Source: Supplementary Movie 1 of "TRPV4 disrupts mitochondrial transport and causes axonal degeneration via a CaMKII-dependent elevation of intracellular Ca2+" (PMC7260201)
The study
The authors express human TRPV4, a calcium-permeable cation channel mutated in some inherited neuropathies, in Drosophila neurons. They compare no TRPV4, wild type, the neuropathy mutant R269C, and R269C with a second, pore-blocking mutation (M680K).

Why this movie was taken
It is one of four movies of spontaneous calcium activity in class IV dendritic arborization (C4da) sensory neurons. The view is of their axonal projections in the ventral nerve cord of a dissected larva, with no drug mentioned. The neurons express membrane-tethered (myristoylated) GCaMP5, shown in grey, which gets brighter when calcium rises. Judging by the order in the text, this is probably the control without TRPV4, but the caption does not give the genotype. Single panel, widefield microscope, 63x oil objective, 4 frames per second for about 1 min; the printed clock runs from 0 to 58 s. Scale bar 10 µm.

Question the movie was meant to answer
Do the axonal projections show spontaneous calcium transients in this genotype, and if so how often and where?

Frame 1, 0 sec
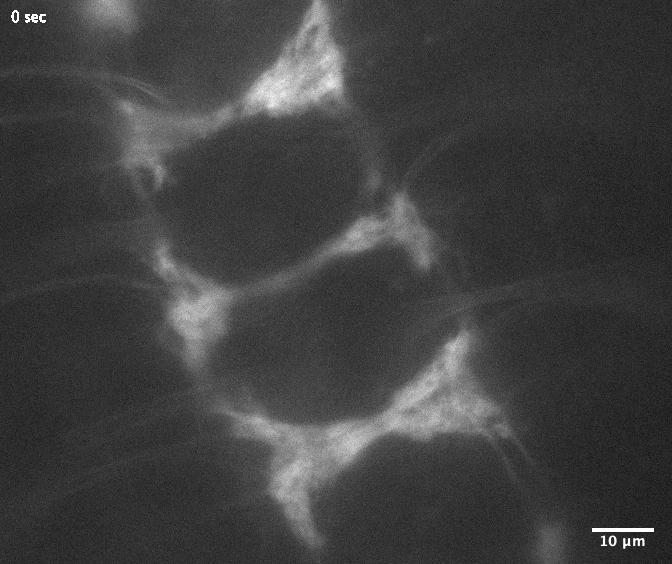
Class IV da neurons are the larva's body-wall nociceptors: their dendrites tile the epidermis, and each sends one axon into the ventral nerve cord. Here those axons enter as faint lateral fibres, then branch in the neuropil of each segment. Terminals gather in paired patches on either side of the midline, joined across it by commissural branches and along the cord by thinner longitudinal ones, which builds the ladder whose three rungs are in view. In the intact animal, noxious heat, harsh touch or bright light triggers spikes that travel to these terminals, where voltage-gated channels admit calcium and drive transmitter release onto central neurons.

The dissected preparation receives no stated stimulus or drug, so the movie asks whether calcium rises spontaneously. TRPV4 would add another calcium entry route; if this is the control, as seems probable, it shows the neurons' own activity.

The whole arbor is already visible because membrane-tethered GCaMP5 has a basal glow. The terminal patches outshine the entering axons, most simply because many fine membranes are packed there. One patch in the first rung is brighter than its partner, which could reflect elevated calcium, membrane density or focus. A single frame cannot separate these; only change over time can reveal a transient.

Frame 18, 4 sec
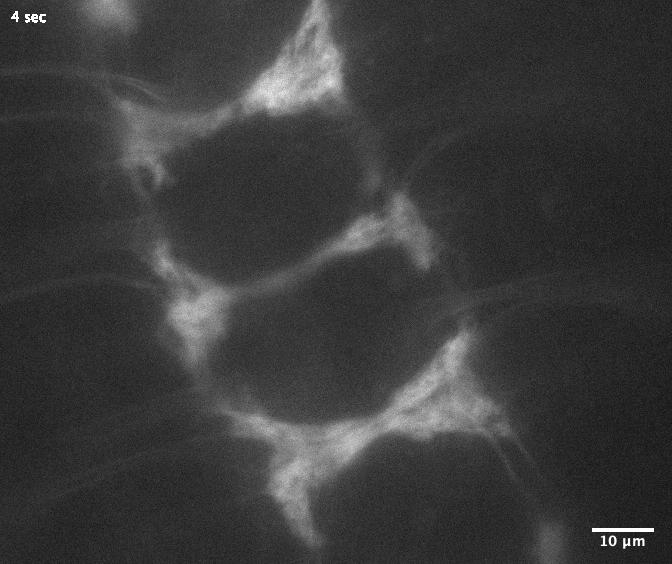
The C4da terminals are already mildly active on one side. In the dimmer first-rung patch GCaMP5 rises three times, at about 1, 2 and 3 s, by roughly 6 to 11% above its local level and for about half a second each. The adjoining commissure follows the second and third rises, and the second-rung patch on the same side follows the second by about 4%. None is a flare obvious to the eye, and the other side and the third rung show nothing comparable. A few spikes arriving together and briefly opening terminal calcium channels would give rises of this size and speed, although the movie records calcium and not spikes. A strong burst would probably brighten a patch much more and fade over a second or longer.

The brighter patch in the first rung keeps its lead over its partner throughout. That persistence argues against a brief transient caught at the start and favours a standing difference in membrane density, sensor level or focus, although a steadily raised calcium level remains possible.

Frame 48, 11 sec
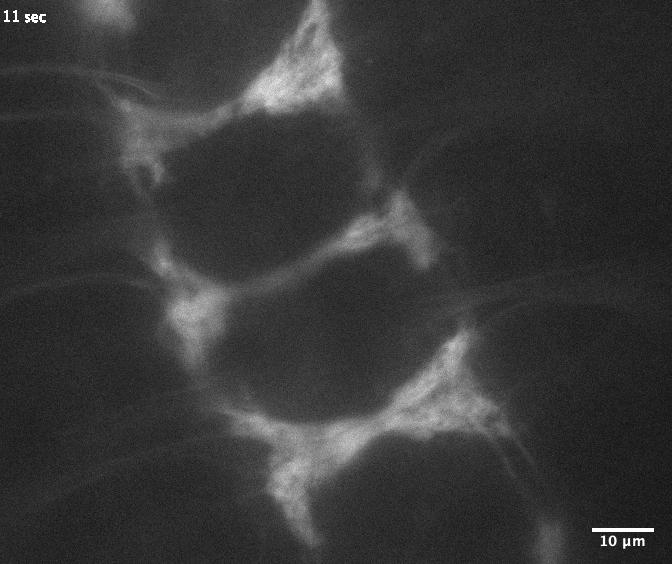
The C4da terminals on the side of the dimmer first-rung patch calm down between 4 and 11 s, with rises of only about 3%, while small events appear elsewhere. The second-rung patch across the midline brightens by about 5% near 6 s and 4% near 9.5 s, and the third rung's tail-bearing patch with its commissure by about 4% near 10 s. These are not simultaneous, so they probably come from different neurons and not from one change affecting the whole cord. Weak, scattered firing is the likeliest source, with calcium extrusion and buffering returning each patch to its level within about a second.

The slow fading of the field is mostly loss of diffuse haze, probably bleaching, since the terminals hold nearly the same signal above it. The second rung also softens slowly, which fits a gradual focus drift and is separate from the brief rises.

The brighter first-rung patch still neither decays nor spreads to its partner, which further favours a fixed difference over activity. Such modest activity is compatible with the probable TRPV4-free control but cannot identify the genotype.

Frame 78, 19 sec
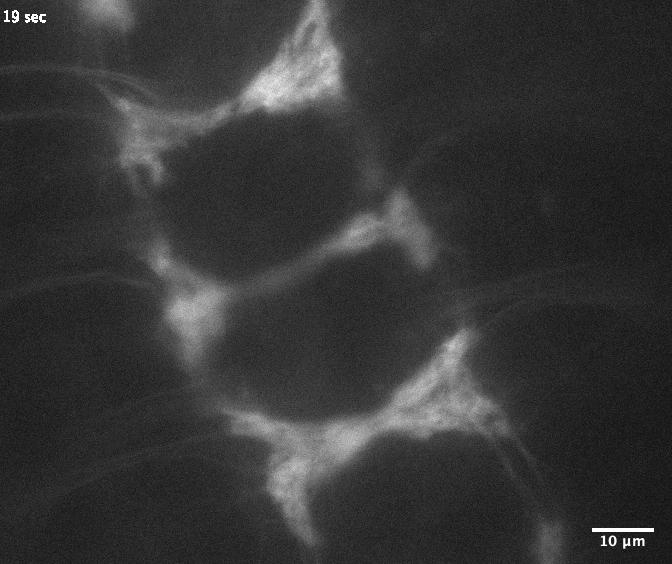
The C4da terminals on one side of the cord become active together. At about 13 s GCaMP5 rises by some 14% in the dimmer first-rung patch, 9% in its commissure and 4% in the second-rung patch on the same side, and smaller rises flank it at 12 and 15 s. The increase runs along fine strands and has no darker rim beside it, so calcium explains it better than a focus or position shift, which would brighten some edges and darken others. Near 19 s the bright first-rung patch rises by about 4% as well. The third rung stays quiet.

The likeliest source is ongoing firing: recordings in other preparations show that C4da neurons spike spontaneously without a noxious stimulus (PMC4786431, PMC5653240). Each half-segment is known to have three C4da neurons, so a patch pools several axons. The shared timing in two rungs could come from axons branching into both segments, or from a common central input. Whether the axons are still connected to their cell bodies is not stated; if cut, the spikes would have to start in the axons.

Slower than these events, the dimmer first-rung side sharpens while the second rung's commissure softens, which fits a drift in focus.

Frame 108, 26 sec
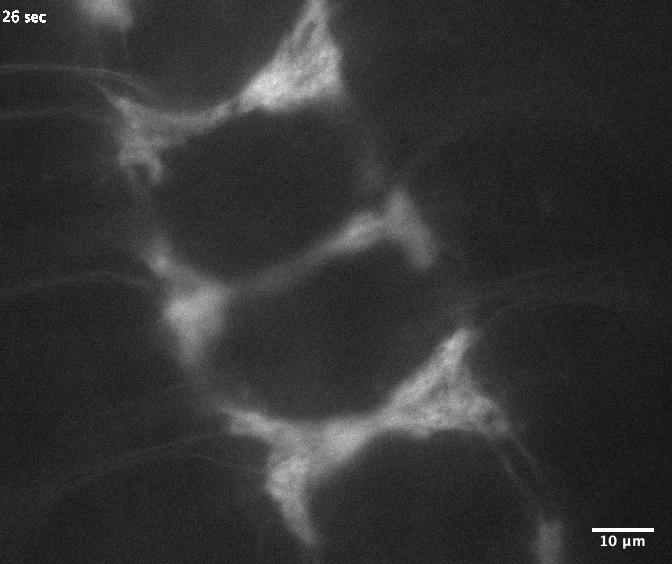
The C4da terminals on one side fire off three clear calcium rises between 19 and 26 s. GCaMP5 in the dimmer first-rung patch climbs by about 9% at 19.5 s, 16% at 22 s and 9% at 25 s, each lasting about a second or less, and the second-rung patch on the same side follows by 3 to 6%. The two patches peak within one frame of each other, so no travelling wave is resolved at four frames per second. At 22 s the rise extends along strands of the first-rung commissure toward the bright patch, as expected if axons that cross the midline carry it. The second-rung patch across the midline has its own rise of about 4% near 20 s, between the others, and the third rung stays quiet.

The cord drifts only slowly in this interval, and the brightening has no matching dark edge, so movement is unlikely to explain it. These neurons therefore show repeated small calcium entry that clearance keeps brief. A wide-open calcium-permeable channel would probably disturb this balance more, as larger events or a lasting rise; the first is not seen, and the second cannot be judged without a calibrated baseline.

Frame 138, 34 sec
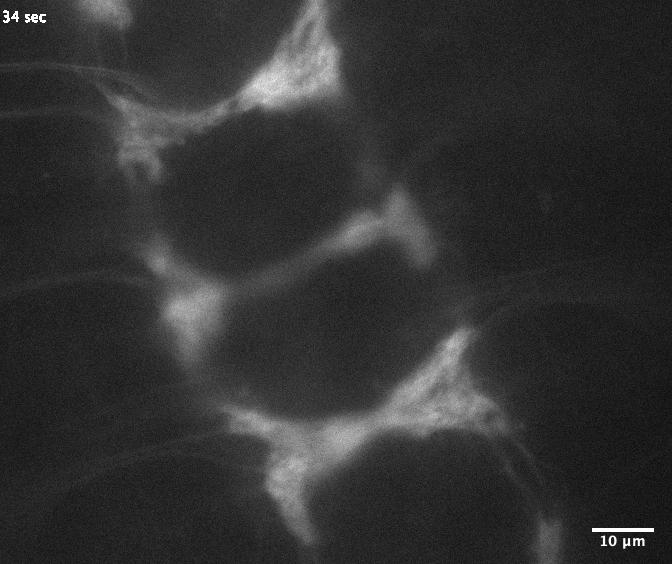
The C4da terminals on the more active side continue at a lower pace between 26 and 34 s. GCaMP5 in the dimmer first-rung patch rises by about 6% near 29 s and 10% near 32 s, and the second-rung patch on that side joins the larger rise by about 4%. The second-rung patch across the midline rises by 4% about a second later, so the two sides are not simply driven together. The first rung's dimmer side stays crisper, which fits focus and not these brief events.

The arbors also keep their form, with continuous commissures and entering axons and no new swelling or beading. In other neurons, severe calcium overload can activate calpains and break down the cytoskeleton, often with beading. Its absence here argues weakly against such overload, but a moderate standing rise could leave the shape intact over half a minute.

The modest size of the rises need not mean weak firing alone. Descending inhibitory neurons are known to act on C4da terminals through GABA-B receptors and reduce their calcium rise (PMC10579361), so such inhibition could contribute if that circuit is active in this preparation; the movie cannot test it.

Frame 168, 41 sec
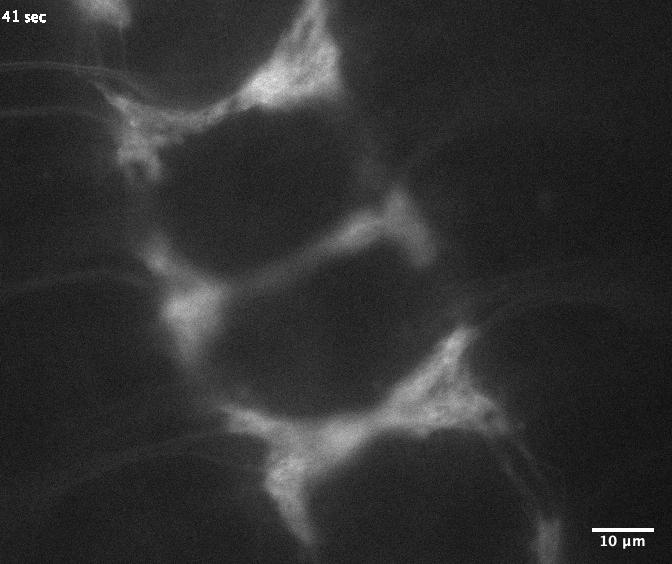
The C4da terminals on the active side give one of their largest rises between 34 and 41 s. Near 36.5 s GCaMP5 climbs by about 16% in the dimmer first-rung patch, 13% in its commissure and 6% in the second-rung patch on that side; about 10% more follows in the first-rung patch at 38.5 s. The bright first-rung patch takes part weakly, by about 4%.

Just before this, from about 34.5 to 37 s, the whole cord shifts sideways by roughly 0.3 µm and returns, perhaps pulled by a muscle twitch. A rise of about 6% in the third rung near 35.5 s coincides with that movement and cannot be credited to calcium. The rise on the active side peaks as the cord settles and, again, brightens strands without darkening their edges, so it is more likely a calcium event; whether it is linked to the movement is unknown.

Exciting GCaMP requires blue light, to which C4da neurons are known to respond through Gr28b and TrpA1, so the recording is not strictly stimulus-free. Light could contribute to this activity, but the illumination is constant and the terminals on the two sides behave differently, so the movie cannot show it.

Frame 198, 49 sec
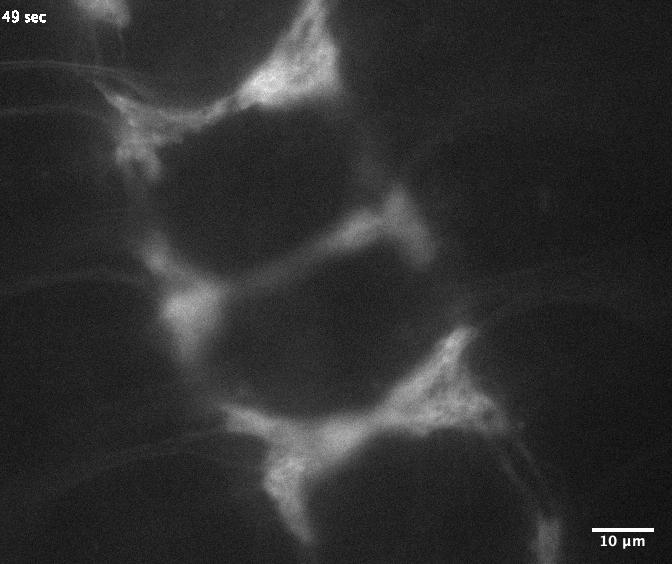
The C4da terminals on the active side keep producing small calcium rises: GCaMP5 in the dimmer first-rung patch increases by about 7 to 8% near 43.5, 47 and 48.5 s. The second-rung patch on that side joins the first and last by about 4%, while the bright first-rung patch rises by about 4% near 47 s. The second-rung patch across the midline has a separate rise of about 3% near 44.5 s, and the third rung stays quiet. The partial overlap suggests that several neurons, some shared between patches, contribute to each event. The dimmer first-rung side remains crisp while the rest of the ladder stays soft or softens slightly, a slow focus effect that does not follow these rises.

The short, nearly simultaneous rises argue against a slow release wave from internal stores. In other neurons, ER calcium release through ryanodine or IP3 receptors can spread along a process without spikes, and no such gradual spread is resolved here. Spike-driven entry is the simpler explanation, although local store release could add to it. Single-vesicle fusion could also occur with little or no calcium rise visible at this scale.

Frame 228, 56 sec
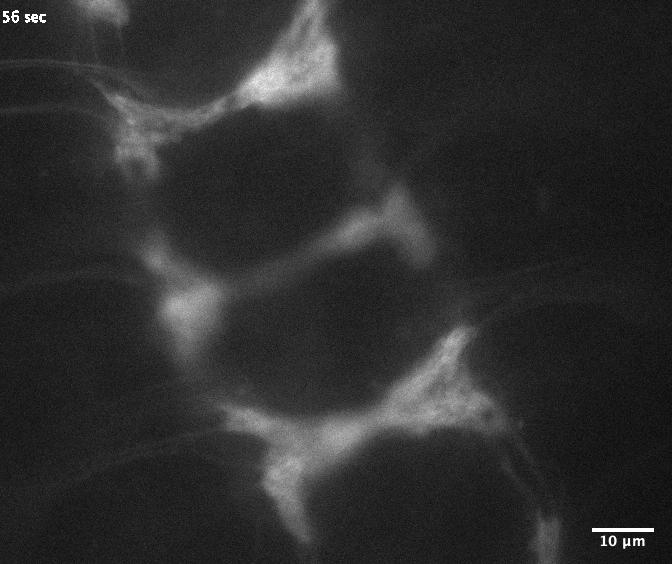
The C4da terminals on the active side dip and then recover. After a rise of about 8% near 50.5 s, GCaMP5 falls to about 12% below its usual level in the dimmer first-rung patch around 52.5 s, and by 4 to 5% in its brighter partner and in the second-rung patch on that side. It recovers within about a second and rises by 8% near 54 s. No lateral jump of the cord accompanies the dip, and strands darken without brighter edges, so reduced calcium is the likeliest cause. A dip below the usual level suggests that these terminals normally carry some calcium from ongoing firing, and that this firing paused; that is an inference, since spikes are not recorded.

So these segments do show spontaneous calcium fluctuations, small and brief, mainly on one side of the first two rungs, with no large flare. This suits C4da neurons that fire at rest, and the probable TRPV4-free control, but a pore-blocked or mostly closed TRPV4 could look the same. It also shows that the sensor and terminals can report change without a stimulus.

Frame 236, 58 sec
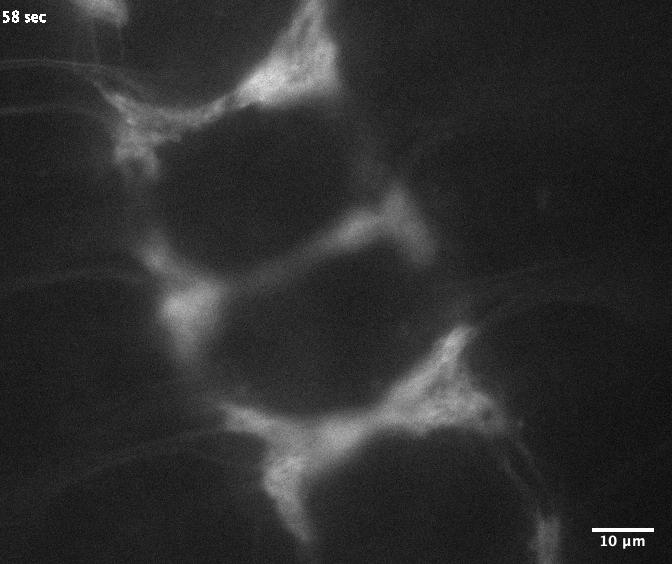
The C4da terminals finish with one more small shared rise: near 57 s GCaMP5 increases by about 4 to 5% in both first-rung patches and in the second-rung patch on the more active side, while the opposite second-rung patch and the third rung stay steady. The answer is therefore spontaneous but modest calcium activity, not silence.

Over the minute, the first- and second-rung patches on that side share about fourteen rises, roughly one every four seconds, of up to 16% in the first rung and 3 to 6% in the second. C4da neurons are known to send branches across the midline, and the strands lighting up along the first-rung commissure fit that, so paired patches probably share some neurons.

The bright first-rung patch has kept its lead to the end, so the difference outlasts all these events; a fixed difference in membrane, sensor level or focus explains it best, although a steady calcium difference remains possible. Small, brief rises in intact terminals suit the probable TRPV4-free control but do not prove the genotype.

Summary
C4da neurons are nociceptors whose dendrites cover the larval body wall and whose axons end in the ventral nerve cord. Fine axons enter from the sides and branch into paired terminal patches, joined by commissures and thinner longitudinal strands into a ladder. Spikes reaching these terminals would open voltage-gated channels, and the resulting calcium rise should brighten the membrane-tethered GCaMP5. From 0 to 58 s no patch flares strongly, but the terminals are not silent. On one side, the dimmer first-rung patch, its commissure and the second-rung patch brighten together again and again, by up to 16% in the first rung and 3 to 6% in the second, for about a second. Near 52.5 s they dip by 12% and 5%, then recover. Rises of about 3 to 5% occur independently in the second-rung patch across the midline and, once, in the third rung. Ongoing firing is the likeliest source, with extrusion and buffering keeping each rise brief. The arbors stay continuous and unbeaded. Slower changes are different: the first rung's dimmer side sharpens and the second rung softens, which fits focus drift. The field dims by about a quarter, mostly as diffuse haze fades, while terminal signal above the haze changes little.

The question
Yes, small spontaneous calcium transients are present. The clearest are shared by the first- and second-rung patches on one side, about fourteen in 58 s or one every four seconds; they spread along first-rung commissural strands with no resolved delay. Other patches show only a few, and the entering axons are too faint above the haze to judge. The rises follow individual strands and have no dark rims, unlike the slow focus change, so calcium is more likely than motion; a third-rung rise near 35.5 s coincides with a 0.3 µm shift of the cord and is excluded. The answer is partial for the genotype. C4da neurons are known to fire without a noxious stimulus (PMC4786431, PMC5653240), so this activity fits the probable control, but it does not identify it. The companion films also show small patch fluctuations, and Supplementary Movie 3 has bright flares in single strands that are absent here.

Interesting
First, the first- and second-rung patches on one side fluctuate almost identically, while the opposite side keeps different time. Axons branching into both segments are my favoured explanation, with moderate confidence; a shared central input, or coordinated firing of separate neurons, could do the same. Single-neuron labelling with GCaMP, and cutting the nerve on one side, would separate them.

Second, the dip near 52.5 s falls below the usual level, which suggests a pause in tonic firing, as opposed to bursts from a silent state; confidence is moderate to low. Recording spikes from the nerve during imaging would test it.

Third, the first-rung patches differ in brightness across the midline throughout, and the dimmer one stays dimmer even after it sharpens, so focus alone explains this poorly. Unequal terminal membrane or sensor level is likely, with moderate confidence; a calcium-insensitive membrane marker imaged alongside GCaMP in z-stacks would tell.

